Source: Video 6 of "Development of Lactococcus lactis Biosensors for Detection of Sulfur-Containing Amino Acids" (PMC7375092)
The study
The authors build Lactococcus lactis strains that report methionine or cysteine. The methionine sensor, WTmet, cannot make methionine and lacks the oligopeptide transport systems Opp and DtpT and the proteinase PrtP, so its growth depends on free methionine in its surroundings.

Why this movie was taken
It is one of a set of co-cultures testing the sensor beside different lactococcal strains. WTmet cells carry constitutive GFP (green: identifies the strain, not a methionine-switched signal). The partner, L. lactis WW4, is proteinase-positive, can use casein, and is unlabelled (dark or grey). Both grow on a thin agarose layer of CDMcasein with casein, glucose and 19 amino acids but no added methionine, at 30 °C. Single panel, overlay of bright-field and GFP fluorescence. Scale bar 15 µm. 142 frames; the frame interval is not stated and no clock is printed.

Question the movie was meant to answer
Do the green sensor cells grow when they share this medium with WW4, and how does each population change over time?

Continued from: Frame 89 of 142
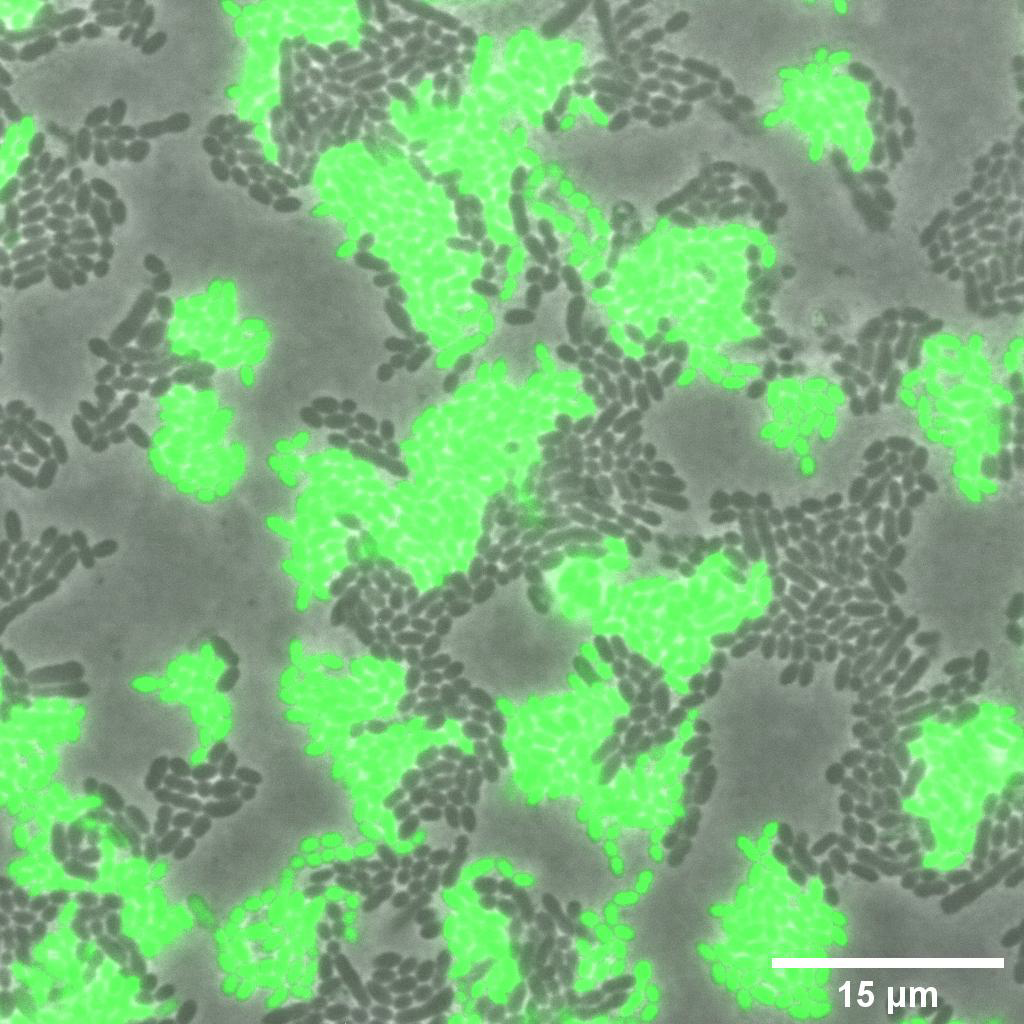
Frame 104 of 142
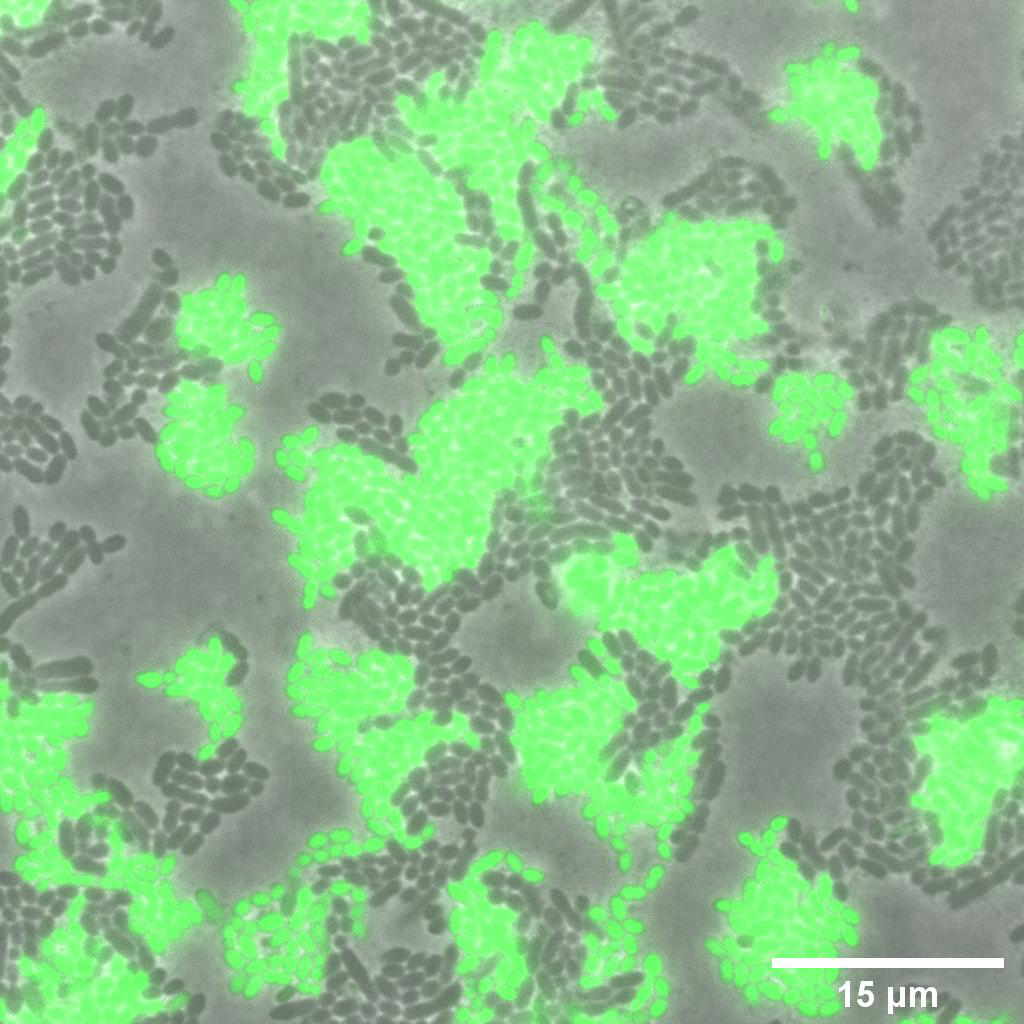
Both strains have now essentially stopped growing, and the first WTmet cells abruptly lose their GFP. Individual cells in the WW4 patches and chains can be matched almost one to one with the previous frame, and the WTmet colonies keep their outlines, including the small groups that still border open agarose. No new septa or folding daughters are evident. This strengthens the case for a shared limit, probably acid or exhausted glucose, over a methionine shortage confined to WTmet, although that shortage could still be present underneath.

Late in the interval a few scattered WTmet cells drop to roughly half their GFP signal or less: one at the lower edge of the loose lower-left group, one inside the large colony near the scale bar and one in a group near the right edge. Where one can be followed, the fall takes a single frame, the neighbours stay bright and the cell body stays as dense as before. That is not bleaching and not complete lysis. The cell has probably lost control of its internal pH, quenching GFP in acid, or its membrane has begun to leak. Another cell in the lower-left group dims more slowly.

These losses are sporadic. WW4 cells keep intact outlines, and their gradual paling accompanies brightening of the agarose, so it is not lysis. Most WTmet cells remain bright, but that does not show they remain viable.

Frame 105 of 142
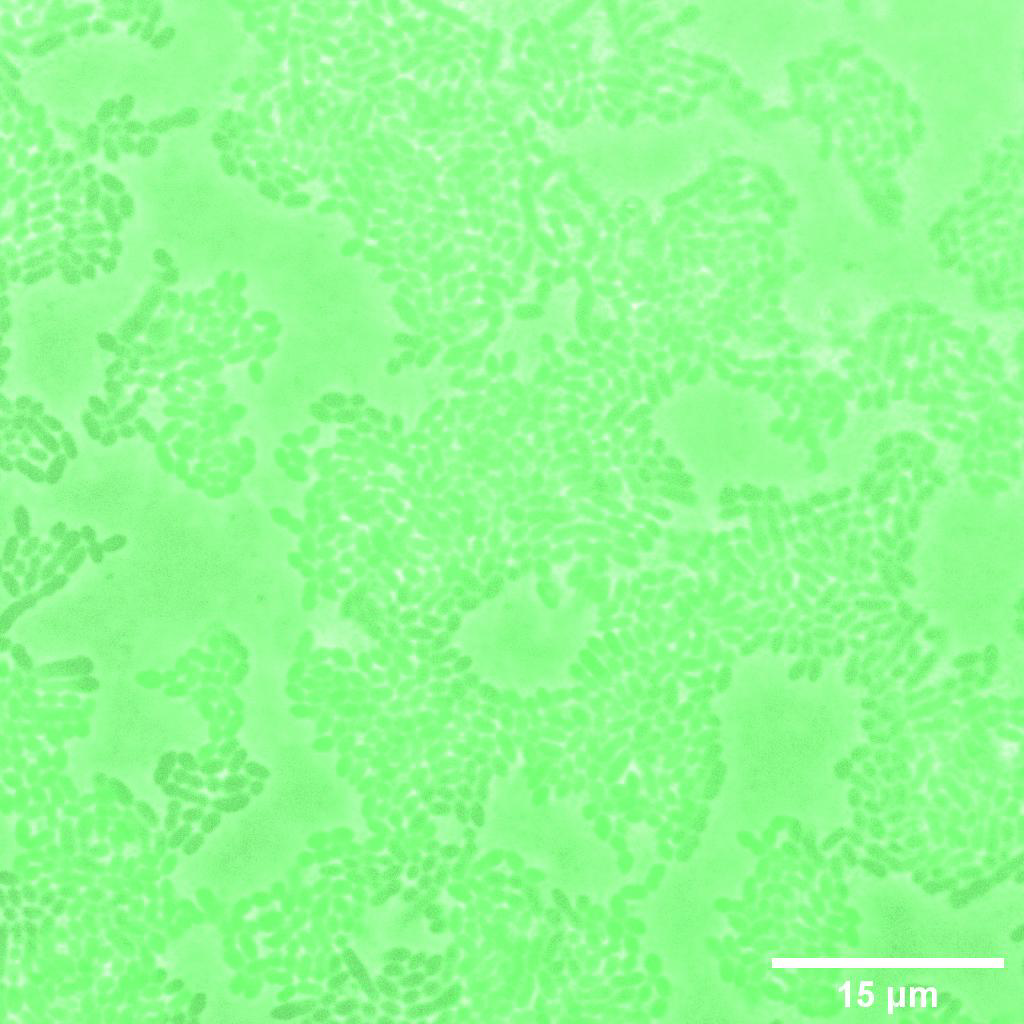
Both strains remain arrested, with no detectable growth, division or daughter folding in this interval. WW4 chains and patches that can still be matched, such as the cluster tucked against the central WTmet colony and the fan of cells at the left edge, keep their cell arrangement, and the open agarose between colonies keeps its shape. This fits the shared limit already suspected, probably acid or spent glucose, but one interval adds little to that case.

GFP signal jumps across agarose, WW4 and WTmet together, an imaging effect that temporarily hides strain identity; WW4 has not gained GFP, nor has WTmet induced or released it. Cell outlines can still be traced inside the WTmet colonies as closely packed ovoid cells separated by narrow gaps, so there is no sign of mass lysis there. Intact outlines do not prove viability, and nothing here shows whether methionine is still available.

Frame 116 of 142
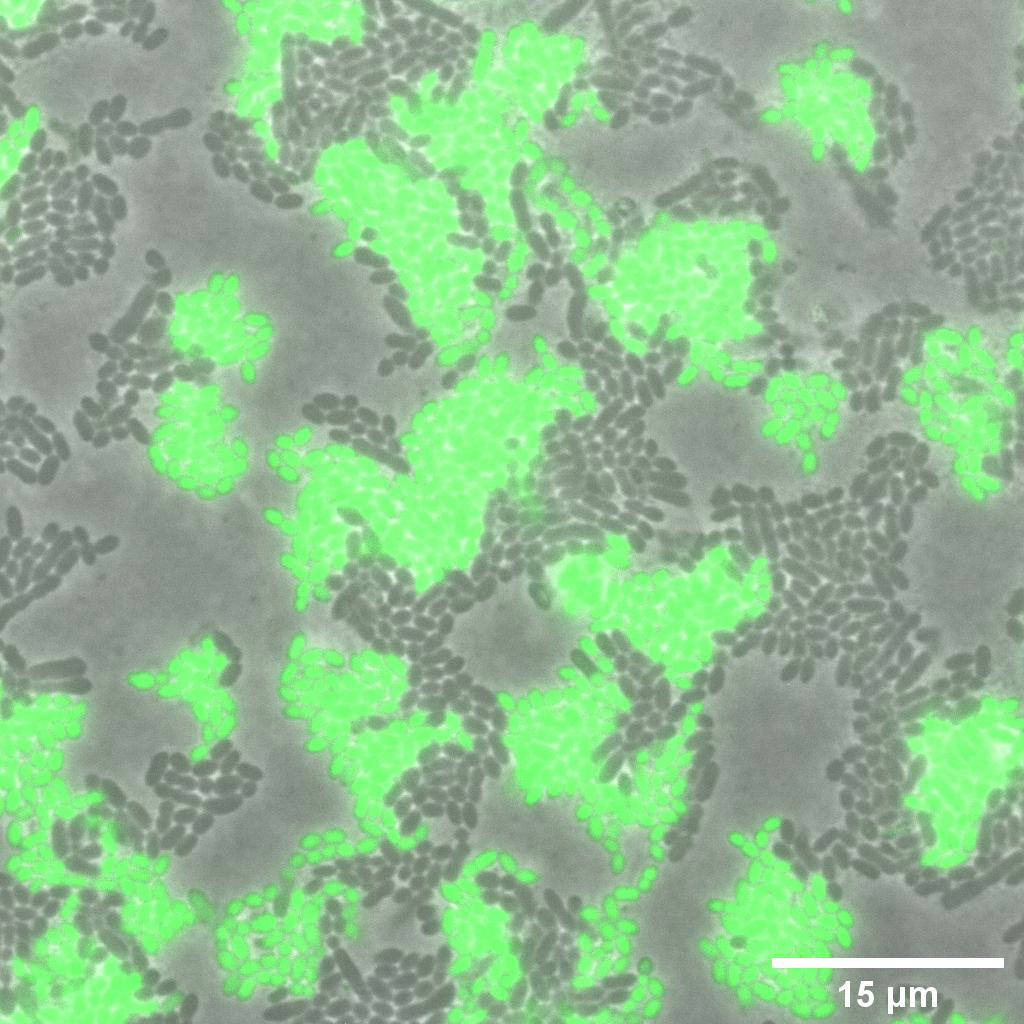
Both strains remain arrested. The WW4 fan at the left edge, the cluster tucked against the central WTmet colony and the WTmet colonies bordering open agarose all keep their shapes, with no convincing new divisions or folding daughters. With the glare gone, WW4 cells show the same contrast against the agarose as before it and keep complete outlines, so most envelopes have stayed intact during starvation or acid stress.

Strain identity is readable again. Most WTmet cells retain GFP, and their colonies cover an area roughly comparable to WW4's, so the sensor has multiplied many-fold from single cells and pairs. Sustained methionine supply, probably from WW4's casein breakdown, fits this, but only WTmet grown alone would exclude traces in the medium.

The glow that WTmet colonies cast on the agarose is about a tenth weaker than before the glare, so the population as a whole is starting to lose GFP signal, through bleaching, a falling internal pH or slow loss of the protein. In addition, a few cells that were bright before the glare are now GFP-poor, for example at the margin of a group below the centre, so single-cell losses went on while the glare hid them. Not every dark cell inside a WTmet colony is one of these: the one inside the central crescent is a WW4 cell enclosed as the colonies grew together. The diffuse GFP where that colony meets WW4 dates from the growth phase and is probably overlapping, out-of-focus WTmet, not recent leakage.

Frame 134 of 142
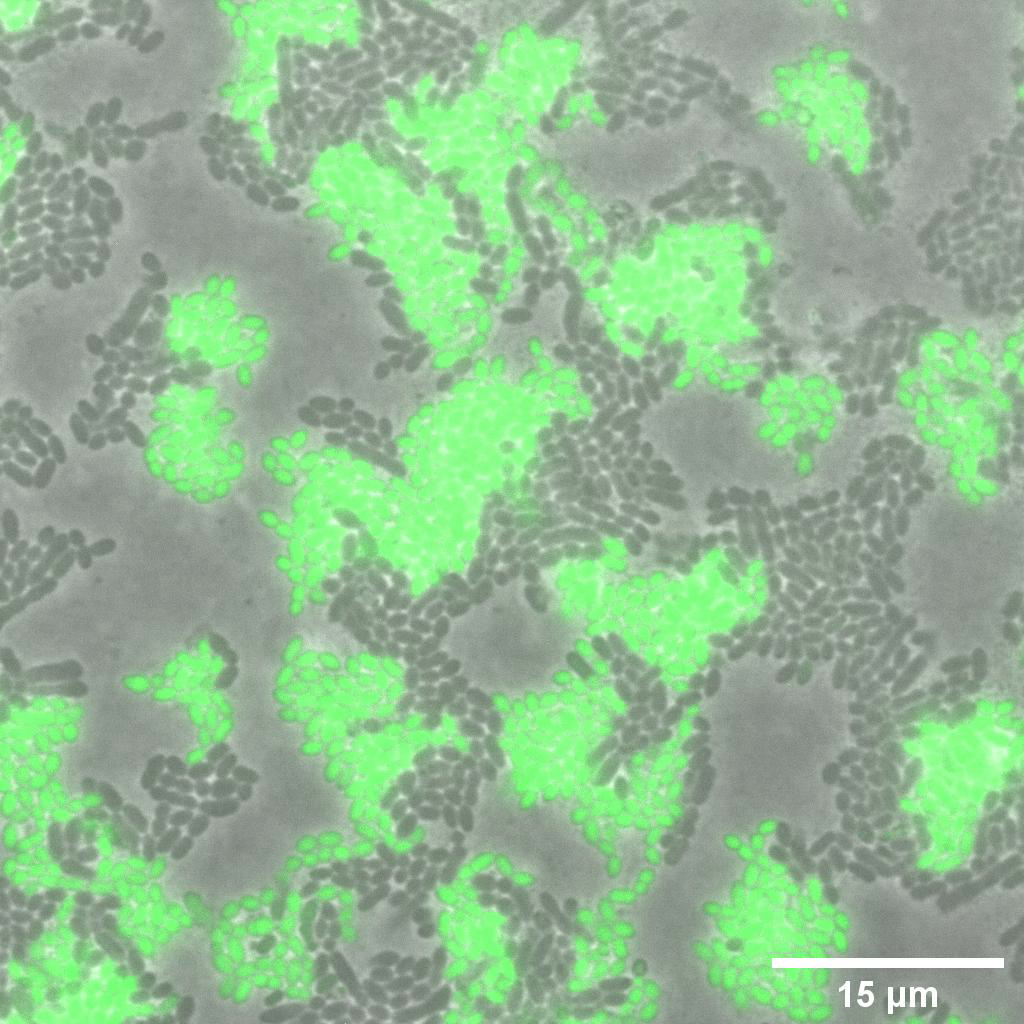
Both strains remain arrested, while WTmet loses GFP in two ways: slowly across the whole population and suddenly in single cells. Colony glow declines by about another tenth, and more cells fall out of saturation, so the remaining bright cells only look unchanged. Bleaching, acidification of the cells or slow loss of GFP could each cause this.

The sudden losses are distinct. In the loose lower-left group, a curved run of WTmet beside WW4 dims along its whole length at once, and later a cell inside the same group turns dark. In the final step, three separate places dim together: the cell joining the small group right of centre to its still-bright tip cell, and two near the upper edge. Each falls to about half its signal or less in one step while neighbours hold theirs. Most of these cells keep their bright-field density, so they have not burst. They have probably lost internal pH control in the acidic medium, or membrane integrity; in other bacteria membrane damage collapses internal pH (PMC13391539). One near the upper edge also turns pale and may have lost cytoplasm.

Colony shapes and WW4 arrangements otherwise match cell for cell. Damage is therefore sporadic, as in prolonged starvation or acid stress. Any methionine released now triggers no visible regrowth, consistent with another factor limiting both strains.

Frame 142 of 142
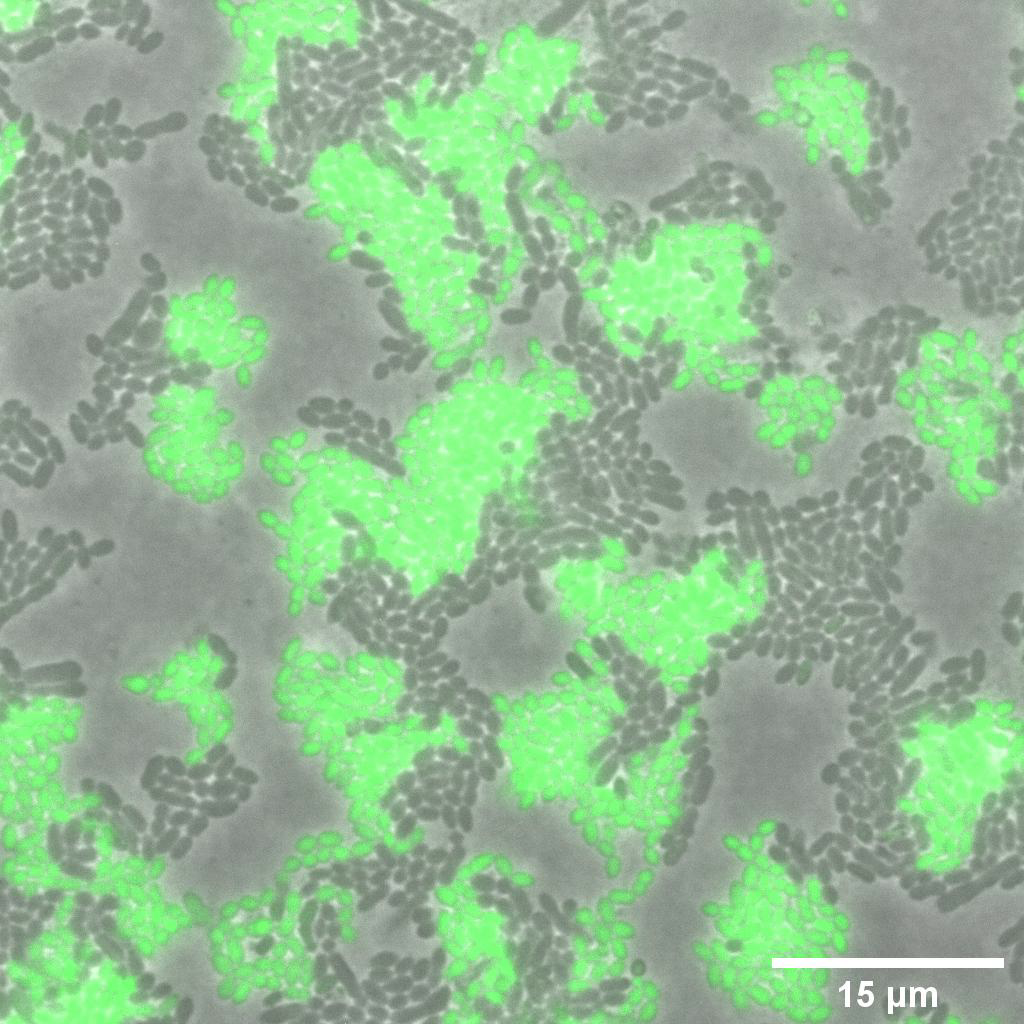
Both strains end the movie in growth arrest: WW4 cells keep their arrangement and WTmet colonies keep their outlines, with no convincing division or regrowth. GFP signal goes on fading slowly across WTmet, and new single-cell losses almost cease. Only one spot at the base of the flattened ring dims clearly, over about three frames. The cells that went dark earlier, including the one inside the large colony near the scale bar and the one at the stem of the small group right of centre, do not recover, so their loss of internal pH or membrane integrity looks permanent. Most WTmet keep some GFP, and WW4 cells keep dark, intact outlines, so mass lysis has not occurred, though viability is unknown.

Overall, WTmet led early, WW4 briefly overtook it in growth rate, then WW4 stopped first and WTmet tapered off after it, probably through acid or spent sugar. Both had multiplied many-fold. Sensor growth thus shows usable methionine reached WTmet, probably as a diffusible product of WW4's casein use. Without WTmet alone or a proteinase-negative partner in this movie, that source remains an inference.

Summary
Two *L. lactis* strains share casein agarose without added methionine. WW4's proteinase PrtP should cut casein into peptides. WTmet cannot use these, so it depends on free methionine. The frame interval is unknown, so times are frame numbers.

WTmet grew first. From frame 1 to 24 the same WTmet lineages increased about 3.4-fold in area, WW4 about 1.9-fold; the central four-cell WTmet group reached about twenty cells by frame 25. Sisters repeatedly folded about old septa. A few WW4 cells turned to ghosts between about frames 19 and 43, and a swollen one collapsed near frame 50. By frame 43 both strains were growing steadily, and by frame 57 WW4 was slightly outpacing WTmet. WW4 then stopped enlarging by about frame 64, while WTmet tapered off until about frame 89, with agarose still open, probably from acid or spent sugar. From about frame 97 single WTmet cells abruptly lost GFP, and the whole WTmet population slowly dimmed.

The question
The movie clearly shows that WTmet grows beside WW4 (frames 1, 12, 25, 43), multiplying many-fold before it stops (frame 89). Its lead is early. WW4 then accelerates (frame 57), and both end covering roughly comparable areas.

It only partly answers whether WW4 feeds WTmet. Several doublings should dilute internal reserves, so external methionine is likely, and casein breakdown by WW4 is a plausible source. WTmet grew before WW4 was fully active, and far from it as well as near, which fits diffusion but also traces in the medium. The companion movies weaken the second reading: on the same kind of medium WTmet hardly expands beside SK11 or the PrtP-positive laboratory strain, although those partners fill the field, and it expands several-fold beside NCDO176 and IPLA838. Its growth therefore varies with the partner, though the two fast-growing partners may also have used up methionine or stopped everything early. The decisive controls, WTmet alone and WTmet with a proteinase-negative derivative of WW4, are still needed.

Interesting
First, WTmet started ahead of its supposed feeder (frames 1–25). Carried-over methionine could support early divisions while WW4 adapts to casein, but the near-standstill of WTmet beside SK11 suggests carry-over alone is small, so WW4 may release methionine early. I am confident of the lead, less so of its cause. Washing and methionine-starving WTmet, then timing growth with and without WW4, would test it.

Second, a few WW4 cells faded, and one cell already swollen at the start collapsed. Autolysin activity, prophage or wall damage could be responsible, releasing methionine and peptidases. Lysis is likely; local feeding is not supported, since a WTmet group beside a ghost grew at the same rate as one without (frames 43–57). Propidium iodide, autolysin mutants and prophage-cured WW4 would help.

Third, WW4 stopped before WTmet, and then single WTmet cells lost much of their GFP, often within one frame and mostly without losing density (frames 97–134). A shared limit followed by sporadic loss of pH control or membrane integrity fits. The arrest is certain, its cause not. The slow dimming of all WTmet could be bleaching. Buffering, added glucose, added methionine, a pH sensor and a viability dye would separate these explanations.

